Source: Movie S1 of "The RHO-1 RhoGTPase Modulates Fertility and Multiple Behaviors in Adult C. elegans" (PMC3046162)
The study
The authors use transgenes to raise or lower signalling by RHO-1, the single C. elegans RhoA ortholog, and examine adult animals. Activity is raised with the constitutively active form RHO-1(G14V) and lowered with the inhibitor C3 transferase, from either a heat shock promoter or the unc-17 promoter of cholinergic neurons.

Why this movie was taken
It records the behaviour of adults carrying nzIs29, an integrated transgene expressing RHO-1(G14V) from the unc-17 promoter. No heat shock is needed. It is a single greyscale view through a stereomicroscope; no fluorescent marker is shown. The methods give 10 frames per second for two minutes, but the file has about 500 distinct frames among 1500, so playback timing is unsure. No clock or scale bar is printed. The caption names wild type as the comparison, and another caption cites this movie for wild-type controls, but no label in the two frames seen shows whether wild-type animals are included.

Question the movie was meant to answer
How do adults with activated RHO-1 in cholinergic neurons move and hold their bodies?

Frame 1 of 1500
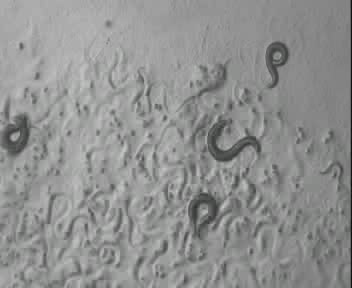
Adult C. elegans lie on a bacterial lawn, and the system on show is the motor circuit that bends them. Cholinergic motor neurons release acetylcholine onto dorsal or ventral body wall muscle and also drive GABAergic neurons that relax the opposite side. Alternating bends then pass along the body and push the worm over the agar. Earlier work showed that active RHO-1 promotes acetylcholine release, partly by inhibiting the diacylglycerol kinase DGK-1. The diacylglycerol that is spared engages UNC-13, which primes synaptic vesicles. Here nzIs29 should keep RHO-1 signalling on in cholinergic neurons, testing how excess drive reshapes posture and movement.

The animals are already bending strongly: three of the four large worms curl into nearly closed loops, and the fourth holds a deep S. Wild-type adults usually crawl in shallower waves, so muscle on one side is probably contracting hard over much of the body in the coiled animals. Tightly winding grooves in the lawn suggest that worms have crawled here with deep bends, although larvae may have made some of them; one small worm, probably a larva, lies nearby. A single frame cannot show whether the coils persist or are passing turns, and no label confirms each animal's genotype.

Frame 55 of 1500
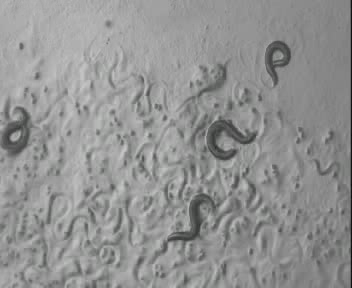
Two of the four adults show that their coils are deep bends travelling along the body, so the motor circuit still alternates dorsal and ventral contraction. The lower adult leaves its loop as one end leads out and bends the opposite way, while the trailing part slides around the old curve into an S. The central adult also slides along its own curved path: its leading end sweeps round to meet the trailing end, then bends the other way as the trailing end withdraws. Muscle cells therefore contract and relax in sequence, which argues against fixed spasm in these two.

Activated RHO-1 probably increases acetylcholine release enough to deepen each bend without abolishing the rhythm. The curling costs progress, since both animals remain near their starting places. The other two adults keep their loops, shifting mainly at the ends. Heads are not clearly resolved, so forward crawling cannot be separated from reversal, and repeated frames make speed unreliable.

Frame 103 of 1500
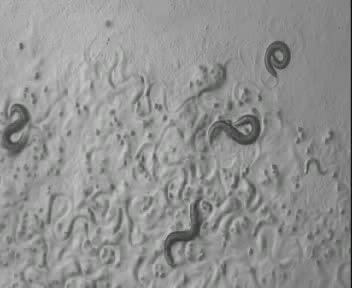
The circuit still passes bends along the body, and the central adult now shows that deep curling is not confined to one side. As its trailing part slides out of the old C, its leading end curls the opposite way until it nearly touches the midbody. Dorsal and ventral muscle therefore each produce a loop in turn, as expected if excess acetylcholine from RHO-1-activated neurons raises the gain of both half-cycles. A fixed one-sided bias fits this animal less well.

The upper adult differs: its outer end is drawn in, leaving an empty groove, while its inner end winds further into a spiral. It is moving along its own body with the bend still on one side, probably because the switch to the opposite side is late. The adult at the edge, which had kept its loop, now opens it into a tight S. The lower adult slides forward along its bends, adding a sharp new one at its leading end. Excess drive thus appears to waste propulsion on curvature rather than stop movement.

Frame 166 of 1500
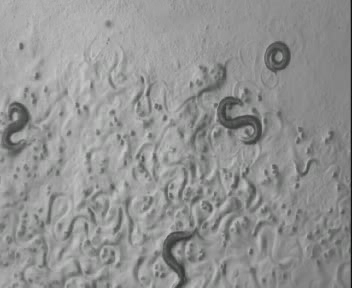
The circuit completes another deep half-cycle in the central adult. Its leading end crosses the trailing end, then turns the opposite way and curls into a hook while the tail withdraws around the old loop. Muscle on the two sides is still taking turns, but each turn swings the animal back over its own ground. The trailing ends of this worm and the lower one taper finely, so both are probably crawling forward, with excess drive deepening bends rather than forcing reversal.

The lower adult travels farther, its tail following the body's track as its leading end leaves the field. Its bends are shallower than the central worm's, so the effect on posture varies between animals or over time.

The upper adult draws its outer end in until the spiral is almost a closed ring with a thin tip protruding. This fits forward movement with a prolonged bend to one side, supporting a delayed switch. The edge adult largely keeps its tight S, while the small worm passes bends along its body.

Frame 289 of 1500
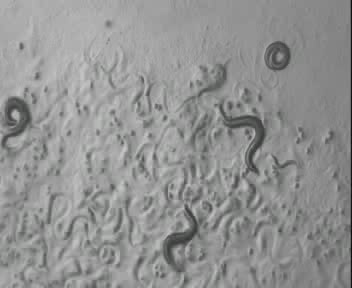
The motor circuit switches direction in two adults. The central animal first drives its leading end round until it closes on its own midbody, while the other end is drawn in. It then backs out: the formerly trailing end re-extends, the loop unwinds, and the body opens into a broad S. The lower adult likewise slides farther out of view, then comes back with its former trailing end in front. If the earlier reading of the tails is right, both have switched from forward crawling to reversal. B-type motor neurons mainly drive the first and A-type the second. Both classes are cholinergic, so activated RHO-1 leaves both programmes usable. The near-simultaneous switch might reflect a shared disturbance such as vibration, or chance.

The central worm's coil was thus releasable, and it travels farther once unwound. The upper adult instead draws in its protruding tip and stays a closed ring, while the edge adult winds one end into a spiral, so sustained one-sided bending persists in some animals.

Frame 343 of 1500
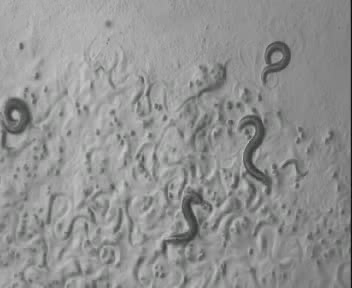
The upper adult releases a coil that had looked locked, which supports the delayed switch proposed earlier over permanent one-sided contraction. It holds its closed ring at first. Then its inner end, the one that had been winding into the spiral, slips out across the ring and bends the opposite way, turning the ring into a loop with a reversed stem. Body wall muscle on the opposite side can therefore still shorten, probably once dorsal-ventral alternation finally overcomes the prolonged drive. The same end still leads, so this is probably forward drive with the late half-cycle arriving at last.

The edge adult does the opposite, drawing its outer end inward so that its spiral closes further. The lower adult continues with its former trailing end in front, but that end now hooks sharply. Deep bending therefore also occurs during probable reversal, as expected if RHO-1 strengthens output from both A- and B-type neurons. The central adult keeps reversing: its tapered, probable tail end advances further while its head end is drawn in and hooks. Its backward wave is thus sustained, with moderate bends.

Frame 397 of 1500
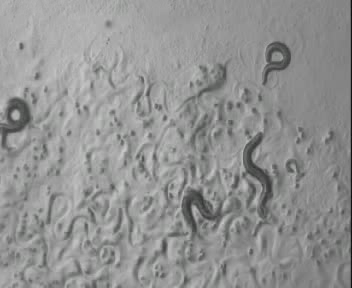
The motor circuit sustains real travel in the central adult, but backward: the tapered, probable tail end still leads, and the hooked head end is drawn out of its bend and along the track. The body gains roughly a fifth of its length. Each region follows the same path in moderate bends, so muscle cells contract in order from tail to head, and A-type neurons probably keep driving a full wave with RHO-1 activated.

The lower adult also keeps moving in its reversed direction. The end that was hooked pushes out of the bend while the other is drawn in, but that trailing end looks thin as well, so calling this a reversal rests more on which end led before than on shape.

The edge adult holds its spiral for most of the interval, then one end slides outward and leaves an open ring. Its coil was therefore releasable too. The upper adult hardly moves, keeping its loop and reversed stem, so the switch of bend at one end has not yet started a travelling wave. The small worm tightens from an arch into a loop, suggesting that the deep-bending tendency may extend to larvae.

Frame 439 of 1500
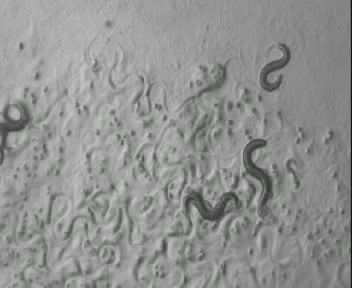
The motor circuit now turns the upper adult's local bend into a travelling wave. The reversed stem hooks and pushes outward while the opposite, tapering end withdraws around the old ring, leaving an empty groove and an S-shaped body. The wave was thus delayed after the first switch of bend, not absent, and the thin trailing end makes forward crawling plausible.

The lower adult adds a bend at its leading end, which rises and then curls over, as its other end is drawn out of the old leg. Dorsal and ventral muscle thus keep alternating, in tight bends. The edge adult also slides out of part of its ring, and the small worm's loop opens to a hook.

The central adult instead brings its long reversal to a stop. The tapered tail end stays where it is, while the blunter head end begins to bend to one side. Backward drive from A-type neurons has probably ended, but the anterior bend is not yet handed back along the body, so no forward wave follows within this interval.

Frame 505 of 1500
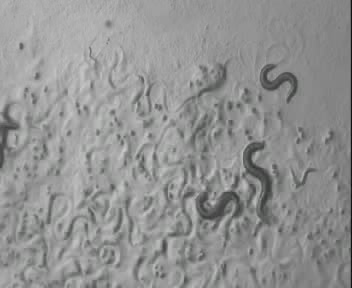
The motor circuit carries the upper adult's delayed switch to completion. Its leading end pushes out onto fresh agar and bends over the opposite way, while the thin end is drawn out of the old ring, leaving an empty groove. Muscle that held the ring has relaxed in sequence, so the prolonged bend gave way to a travelling wave. The edge adult similarly empties most of its ring as it begins to slip out of view, showing again that its coil was not a permanent contraction.

The lower adult first continues its probable reversal: its leading end deepens the arch while the other end is drawn fully out of the old leg. That trailing end then pushes out along a new path and curls inward, as the former leading end edges back. This is probably a brief forward movement with a large head swing, though head and tail remain uncertain.

The central adult only nods at its head end, its body nearly in place, so anterior bending still fails to start forward propulsion after the reversal. The small worm slides out of its hook into an open V, weakening the suggestion that larvae share the sustained coiling.

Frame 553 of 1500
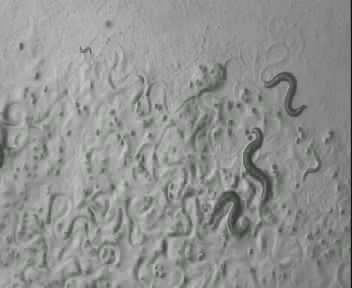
The motor circuit now couples anterior bending to propulsion in the central adult. Its head end swings from one side through straight to a tight hook on the other, and this time the body advances a little as the tapered rear is drawn up its track. The head-end bending that seemed stalled earlier was therefore probably the slow restart of a forward wave after the reversal.

The upper adult keeps travelling: its thin end leaves the old groove while its leading end adds a bend to the opposite side, giving an open S. Dorsal and ventral muscle thus alternate in order once the prolonged coil is released.

The lower adult resumes its probable reversal after the brief push the other way. The end that had curled inward is drawn back and empties its curve, while the opposite end pushes out and hooks deeply. Its sharp hook suggests that excess cholinergic drive still exaggerates each turn, whichever direction the wave runs. The edge adult all but leaves the field. Two small worms also pass bends along their bodies without coiling.

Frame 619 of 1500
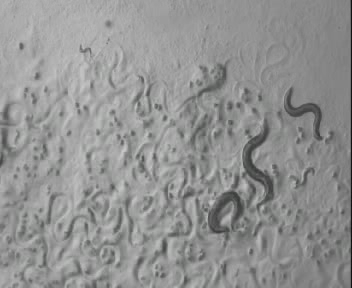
The motor circuit produces both outcomes of raised RHO-1 signalling at once: coiling in the lower adult, travel in the upper one. The lower animal holds its hook at first, then changes direction. The hooked end is drawn in while the opposite end pushes out and curls inward, so the S becomes a nearly closed ring. That leading end bends the same way as the body behind it, so coils probably form when one side stays driven beyond its normal half-cycle. If the emerging blunt end is the head, the suspected reversal has ended.

The upper adult keeps alternating: its leading end swings from one side to the other as its rear leaves the old bend, carrying the body over fresh agar in moderate waves. The central adult opens its anterior hook and its tail end bends further, but it gains almost no ground, so its anterior-to-body coupling remains intermittent. The nearby small worm slides from a V into an S without coiling.

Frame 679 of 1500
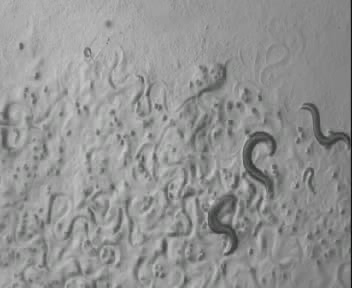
The motor circuit releases the lower adult's coil almost as soon as it forms, so the ring was a deep turn in passing, and my earlier idea that one side had stayed driven beyond its half-cycle needs less weight here. Its leading end pushes out and bends the opposite way while the thin rear is drawn along the ring, leaving an S. That order supports forward crawling, with opposing muscle taking over in sequence.

The central adult moves forward a little, its tapered rear withdrawing from its groove. Its leading end abandons a slight bend one way and hooks over to the other, extending the midbody curve into a deep C. Excess cholinergic drive probably exaggerates this anterior swing. The upper adult alternates normally enough to keep travelling, its leading end leaving the field.

Both small worms now bend tightly, and the distant one curls into a ring and holds it, so I was too quick to say that larvae do not coil.

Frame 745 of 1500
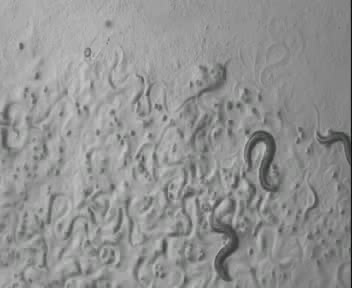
The motor circuit turns the central adult's exaggerated anterior swing into a near-complete about-turn. Its leading end curls inward, reaches back to its own tail and touches or crosses it. The tapered rear then slips away along the old curve, and the leading end bends the opposite way, leaving the worm heading roughly back the way it came. The body follows its track throughout, so the deep bend was handed from segment to segment. The shape resembles an omega turn, which in wild type starts as forward movement resumes and is likelier after a long reversal (PMC3614513). This animal did reverse at length, but then stalled, swung its head both ways and edged forward before the turn. The link is therefore loose, and excess cholinergic drive deepening a forward bend remains the likelier reading.

The lower adult leaves most of its ring and crawls onward in more moderate waves, while the upper adult draws its thin tail along its groove as it leaves the field. Sustained forward output therefore survives RHO-1 activation, even though one over-deep bend can reverse a worm's heading. The nearby small worm unbends and advances in shallow curves; the distant one stays ringed.

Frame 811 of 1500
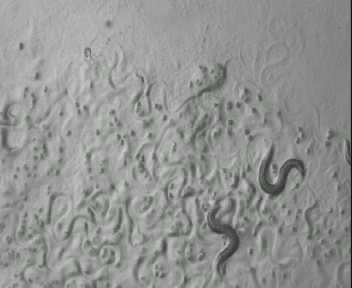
The motor circuit now sustains forward travel in the central adult after its about-turn, with head-end bends handed back along the body. Its leading end first curls up into a J, then straightens and arches over to the opposite side, while the tapered rear is drawn along and out of the old arch. Dorsal and ventral muscle thus alternate in order, and each new anterior bend now recruits propulsion, unlike its earlier stalled head swings. The U-shaped bend remains deep, consistent with excess cholinergic drive raising amplitude without blocking the rhythm.

The lower adult edges forward, then slips back: its former leading end withdraws slightly as its rear refills part of the old groove. This is probably a brief reversal, with A-type neurons taking over from B-type, so its onward crawl was short-lived. The upper adult almost completes its exit. The nearby small worm advances in shallow waves, and the distant one begins to open its ring, so that coil too is releasable.

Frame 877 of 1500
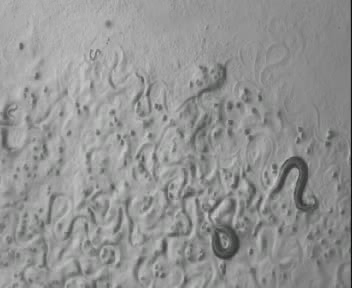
The motor circuit produces steady travel in the central adult and coiling in the lower one, again in the same interval. In the central worm, the leading end pushes out of its arch, straightens, then hooks to the other side as the tapered rear is drawn out of the old U. Each bend passes back in order, so opposing muscles are alternating properly. At the end its leading end meets the nearby small worm, so contact might contribute to that last sharp hook.

The lower adult's brief reversal has ended. Its leading end leaves its groove, curls inward and closes against its own body, while the thin rear follows into the ring. This is probably forward crawling in which muscle on one side keeps shortening as the wave advances, consistent with excess acetylcholine release; whether the opposite side takes over late is not yet visible.

The upper adult has left the field. The distant small worm opens its ring into an S, confirming that its coil was releasable.

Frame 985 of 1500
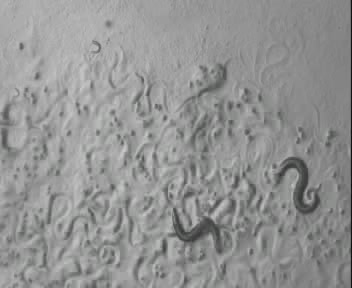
The motor circuit releases the lower adult's ring by letting the opposite side take over. The inner end that had curled into the ring slips out across the body and bends the other way, then curls up again as the rest of the body is drawn round the old ring, leaving it nearly empty. The same end leads as when the ring formed, and each bend passes back along the body, so the one-sided contraction seen before was probably a late switch, not a block.

The central adult first unhooks and pushes its leading end out to the opposite side as its thin rear is drawn up into the arch. It then backs up: the leading end retraces its path into the hook while the tapered tail re-extends. The end identities are secure here, so A-type neurons can probably still take over from B-type under activated RHO-1. The small worm lies curled inside the adult's hook throughout. The adult kept moving forward for a good part of that time before reversing, so touch alone is not a sufficient trigger, although a late contact may have helped. The distant small worm recoils briefly, then reopens into a C.

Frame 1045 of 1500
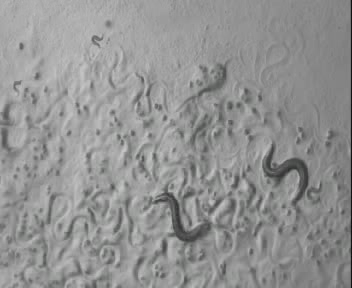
The motor circuit turns the central adult's brief reversal into sustained backward travel. Its tapered tail leads, first pushing out slowly, then bending to the opposite side as the head end is drawn out of its hook. Each bend passes from tail toward head, so A-type neurons probably drive alternating muscle in order, even with RHO-1 activated. The small worm is left curled where the adult's head had been, so the two lay in contact or nearly so. In wild type, anterior touch activates the command neurons that drive reversal. Here the small worm was already beside the head while the adult still crawled forward, so touch remains only a possible trigger, and a spontaneous switch is as likely.

The lower adult leaves its former ring behind, its rear sliding out of the last curve while its leading end extends and then bends sharply to the other side. Its late switch has thus become travel, in fairly deep bends. The distant small worm passes from a C into an S.

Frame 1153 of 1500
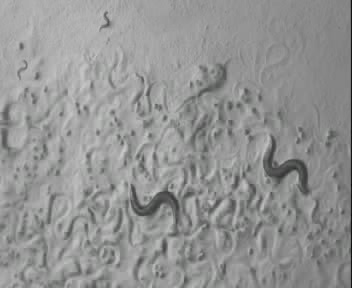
The motor circuit drives sustained travel in the lower adult while the central adult, the one beside the small worm, brings its reversal to a halt. In the lower animal the leading end pushes out of its bend, then curves to the opposite side, and the rear is drawn along the same track out of its old curve. Opposing muscle thus takes over in order, and the bends now stay open with no coil, so RHO-1 activation does not force every half-cycle into a loop. The same end has led since the animal left its ring. It is therefore probably the head and this forward crawling, although both tips look fine and shape alone does not settle it.

The central adult first slides back a little, then nearly stops while its probable head end swings to the other side and edges outward. Drive may be shifting from A-type back to B-type neurons, but no forward wave has followed. The small worm beside it uncurls and slides away, and the two distant ones advance in open waves.

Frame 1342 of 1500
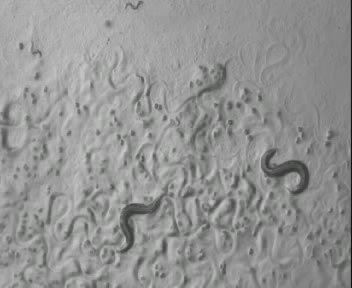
The motor circuit drives the central adult into a coil during forward movement and then frees it by reversing. The probable head end curls inward until it closes on the midbody, while the tapered tail is drawn down and out of its groove. The ring holds briefly; then the tail pushes back up the old track and hooks over, and the ring opens to a C. One-sided contraction again proves releasable, here because the wave ran backward and drew the head out of the coil, probably as A-type neurons took over from B-type.

The lower adult edges ahead, then slips back along its groove. Its leading end swings to the opposite side and pushes into a new bend, and the body follows out of the old arch. The same end again leads, so this is probably forward crawling interrupted by a short reversal, although its trailing tip is hard to separate from the groove behind it. Excess drive from activated RHO-1 thus still leaves ordered dorsal-ventral alternation, but stop-and-reverse episodes, and coils like the central animal's, limit net travel.

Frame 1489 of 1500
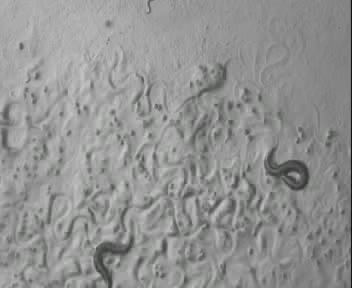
The motor circuit ends the movie still producing both coiling and travel. The central adult repeats its earlier cycle: its tapered tail unhooks and pushes out in continued reversal while the coil-forming head end opens almost straight. After a pause the head end curls inward until it closes on the midbody, as the tail is drawn back, so the loop again forms under forward drive. The head has now coiled twice toward the same side, the side on which most of this animal's earlier head-to-body loops also closed. In wild type the deepest turns are biased to the ventral side (PMC5030097). The excess acetylcholine may therefore exaggerate that normal bias, although the muscle clearly relaxed in between and dorsal and ventral sides cannot be told apart here.

The lower adult crawls, probably forward, without coiling. Its leading end pushes sideways, then bends the opposite way and leaves the field, while its trailing end follows the same groove. Activated RHO-1 thus appears to leave the rhythm intact but often exaggerate bending, though without identified wild-type animals the comparison remains external.

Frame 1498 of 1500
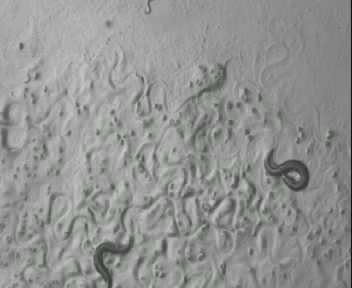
The motor circuit does not visibly change state in these last few frames. The central adult keeps its loop, one end resting against its own midbody and the tapered, probable tail end still bent the opposite way, so muscle on opposite sides is shortened in different body regions at once. The coil therefore still looks like an exaggerated wave rather than a whole-body one-sided contraction. The lower adult holds its bend with barely any shift.

The interval is too short, especially with repeated frames, to tell a paused wave from a slow one. The movie also ends before this second coil opens, so its release cannot be assumed, although this animal's earlier coils all opened. Sustained acetylcholine release from RHO-1-activated neurons probably helps hold the bend, but muscle and neuronal activity are not measured here.

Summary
C. elegans crawls when cholinergic motor neurons excite body wall muscle on one side and, through GABAergic neurons, relax the other, so bends pass along the body. Active RHO-1 should increase acetylcholine release, as earlier work showed. Timing is given by frame number because playback speed is uncertain. At frame 1, three of four adults were looped and the central one held a deep S. The upper adult kept its coil until its inner, leading end pushed out and bent the opposite way by 343; this became a travelling wave by 439–505, and it had left the field by 877. The edge adult's coil opened by 397, and it had all but left by 553. The central adult curled forward into loops on both sides (1–220), made a long reversal (about 229–397), stalled with head-end bending (397–505), edged forward into an about-turn (553–745), crawled forward (745–943), reversed again (about 950–1105), then coiled twice under forward drive (by 1241 and 1489), reversing out of the first. The lower adult probably also made a long, once-interrupted reversal (about 229–565), formed rings by 619 and 877 and released both, then crawled mostly in open bends (985–1489). Only the final coil was not seen to open.

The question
Adults described as carrying activated RHO-1 in cholinergic neurons hold deep bends, often closing into loops (frames 1, 214, 343, 877, 1241, 1498), yet they still alternate bending sides and can travel in both directions (289–397 backward, 745–943 forward). Coiling, stalls and reversals limit progress, so the phenotype looks like exaggerated bending rather than paralysis. The movie answers the question partly. Posture is clear, but speed is unreliable, head and tail of the lower adult are not secure, animals are few, and no wild-type animal is identified. "Deeper than normal" therefore rests on other work: in worm tracking, animals expressing this RHO-1 form from the same promoter had greater body curvature than wild type and dispersed poorly (PMC6150489). The same study's animals with RHO-1 inhibited in neurons lie much straighter in their own movie. Raised acetylcholine release is a likely cause that this movie does not measure; RHO-1 also acts through NCA channels (PMC6150489).

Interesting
1. Coils persist, then open when the leading end bends the opposite way (upper adult, 313–505; lower adult, 892–985) or the worm reverses out (central, 229–289 and 1285–1342). Most of the central adult's head-to-body loops closed on the same side. Excess drive may delay dorsal-ventral switching, perhaps on top of the ventral bias of normal deep turns (PMC5030097). I am moderately sure of the pattern, less of the cause. Calcium imaging of dorsal and ventral muscle, with and without GABA transmission, would test it.

2. After its long reversal ended near 397, the central adult's head end bent repeatedly while its body barely advanced, and forward propulsion returned only slowly from 553. The handover from A- to B-type output, or head-to-body coupling, may be slow. Confidence is low to moderate, since wild type also pauses. Tracking curvature along the body against wild type, and restricting RHO-1(G14V) to head, A-type or B-type neurons, would help.

3. Small worms varied: one stayed ringed (679–745) while another made shallow waves (745–811). If they carry nzIs29, the effect may begin in larvae but vary; genotype and stage are unknown, so confidence is low. Staged, genotyped larvae could be scored for coiling, with transgene expression measured.

